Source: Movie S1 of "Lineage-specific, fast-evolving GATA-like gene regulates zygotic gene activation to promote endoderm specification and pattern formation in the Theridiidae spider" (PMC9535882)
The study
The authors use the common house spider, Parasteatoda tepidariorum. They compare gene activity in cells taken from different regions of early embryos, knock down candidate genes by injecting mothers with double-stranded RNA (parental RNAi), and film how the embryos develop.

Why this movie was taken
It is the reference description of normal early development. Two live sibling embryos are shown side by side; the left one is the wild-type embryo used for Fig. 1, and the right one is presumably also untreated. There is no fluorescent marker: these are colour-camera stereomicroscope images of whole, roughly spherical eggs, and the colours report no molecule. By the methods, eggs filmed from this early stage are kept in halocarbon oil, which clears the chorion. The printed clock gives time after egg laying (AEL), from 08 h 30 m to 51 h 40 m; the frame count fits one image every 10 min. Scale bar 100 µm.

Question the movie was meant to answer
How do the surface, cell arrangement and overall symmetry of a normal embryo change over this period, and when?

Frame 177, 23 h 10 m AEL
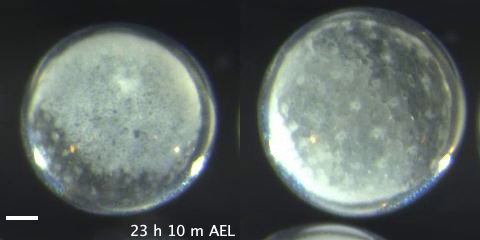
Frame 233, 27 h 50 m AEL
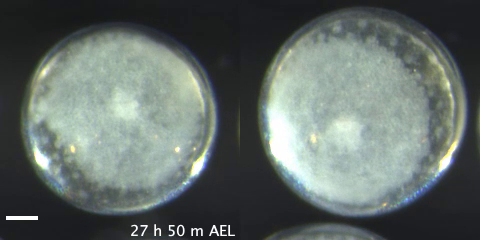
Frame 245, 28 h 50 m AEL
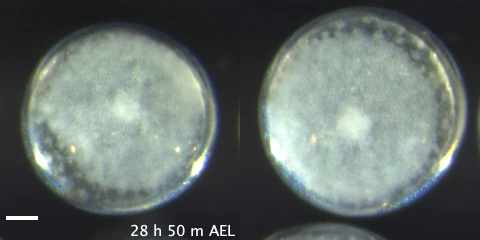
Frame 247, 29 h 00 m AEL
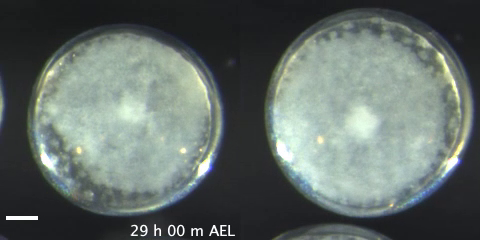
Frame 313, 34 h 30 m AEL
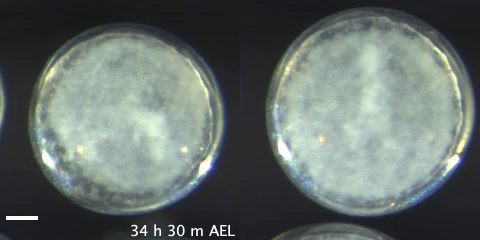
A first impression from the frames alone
Each cumulus may head toward the side of the disc that lay nearest the viewer before the egg turned. Seen: in the left embryo the central patch is displaced to the upper part of the view at 20 h 50 m and is carried down toward the centre. Its cumulus later heads down and to the right. In the right embryo the disc is carried from the lower left toward the upper right, and its cumulus later heads almost straight up. In both, the heading lies very roughly within 50 degrees of the earlier turning direction, so it points to the disc sector that faced the viewer before turning. Inference: different headings in the field do not rule out an external cue, because gravity, oxygen or surface contact would act relative to each egg's own tilt. This weakens the summary's argument that a shared cue is unlikely. With two embryos and estimates by eye, chance remains a strong explanation.

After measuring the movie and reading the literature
Egg tilt does not predict the cumulus's direction
In two sibling spider eggs the migrating cell cluster that fixes the back-belly axis happens to head roughly the way the egg had just turned, but among three more normal eggs only one does so, and one of the two exceptions lay in the same dish.

The test that would settle this, many eggs held at set tilts or slowly rotated, cannot be run here. The test that could be run, more normal eggs from the same paper, came out against the proposed rule: it holds in 3 of 5 eggs overall and in 1 of the 3 not used to suggest it.

A spider embryo first forms a round germ disc with a bright patch, the closed blastopore, at its centre. The cumulus, a cell cluster, then leaves the centre in one direction and fixes the dorsal side. The first reader saw that in both eggs of Movie S1 the cumulus heads roughly the way the disc had travelled while coming round to face the viewer, and suggested that a cue acting through egg tilt might choose the heading.

The description is right. The left patch moves down and its cumulus goes down-right; the right patch moves up-right and its cumulus goes up. On a fitted sphere they differ by 45 and 42 degrees, or 55 and 48 by the disc border. The left value is borderline for the reader's 50-degree limit. The stage jump at frame 245 does not create this. Two random headings agree this well about 6-9% of the time, and the pattern was chosen after it was seen.

The wild-type egg of Movie S3 has the same image jumps as Movie S1, so it is a third egg in the same recording. Its disc rises from the bottom of the view, yet its cumulus goes back down-left, 143-147 degrees from the turn. In Movie S2, the lower gfp control agrees within 4-9 degrees, while the upper is off by 107-131. Both misses survive plausible measurement error. Over five embryos the mean cosine is about 0.2, p about 0.25; the three new embryos alone give -0.17, p = 0.65.

Two things count against dismissing it completely: three of five eggs agree loosely, and five eggs have only 42% power against a moderate bias. A tight rule is disfavoured; a loose bias remains possible. Why the egg contents turn, and what picks the heading, are untested.

The source paper does not compare heading with tilt in the passages and figures examined, though its Methods mention skewering to stop rotation. The species review says it is unknown whether axis directions are set in advance and cites a stochastic model for the second axis, with which the spread here is compatible.

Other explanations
(1) Tilt/gravity/oxygen cue that reliably sends the cumulus to the formerly viewer-facing sector: about 2%. For: left, right, gfp bottom. Against: 2 of 5 more than 100 deg off; a bias of kappa 3 would give a single such miss only 1.5% of the time. (2) Loose statistical bias from tilt: about 10%. For: mean cosine about 0.2, low power. Against: p = 0.25-0.27; three new eggs alone give -0.17. (3) Residual egg turning mistaken for migration in the agreeing eggs: about 5%. For: the right patch still creeps until 245. Against: from 247 a streak lengthens within the disc; in S3 the motion reverses. (4) Stage jump at 245-246 producing the heading: rejected, since tracks lie on either side of it and are measured against the egg outline. (5) Common field direction (light, heat): not supported in 3 of 3 same-dish eggs, which head to -55, +85 and -130 deg, resultant 0.20.

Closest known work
Nearest opened: PMC7082966 (passages), the species review: unknown whether axis directions are fixed in advance; a 'stochastic' model has been proposed for the second axis. Same question and species; no tilt test in the passages. What is left as new here is only a five-egg negative check. PMC7128004 (passages): tarantula yolk sorts by gravity, reversible on inversion and not connected to egg polarity, citing Holm 1952; earlier stage, other species. PMC5574703 (passages): cumulus breaks radial symmetry; no tilt cue found. PMC4982120 (passages): germ-disc condensation; gravity only as the chick example. PMC4618530 (keyword search, no match). PMC9353575 (passages): nothing on heading. Akiyama-Oda & Oda 2010 (cumulus migration) is cited in these; not opened.

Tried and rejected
G4238 eggs: cumulus stays put. g7720: no normal migration. fuchi: no clean cumulus track. S4: skewered, view changes. Shared field heading: three same-dish headings spread. Jitter of picks and centres does not rescue the two misses. Literature searches for gravity or orientation found no test.

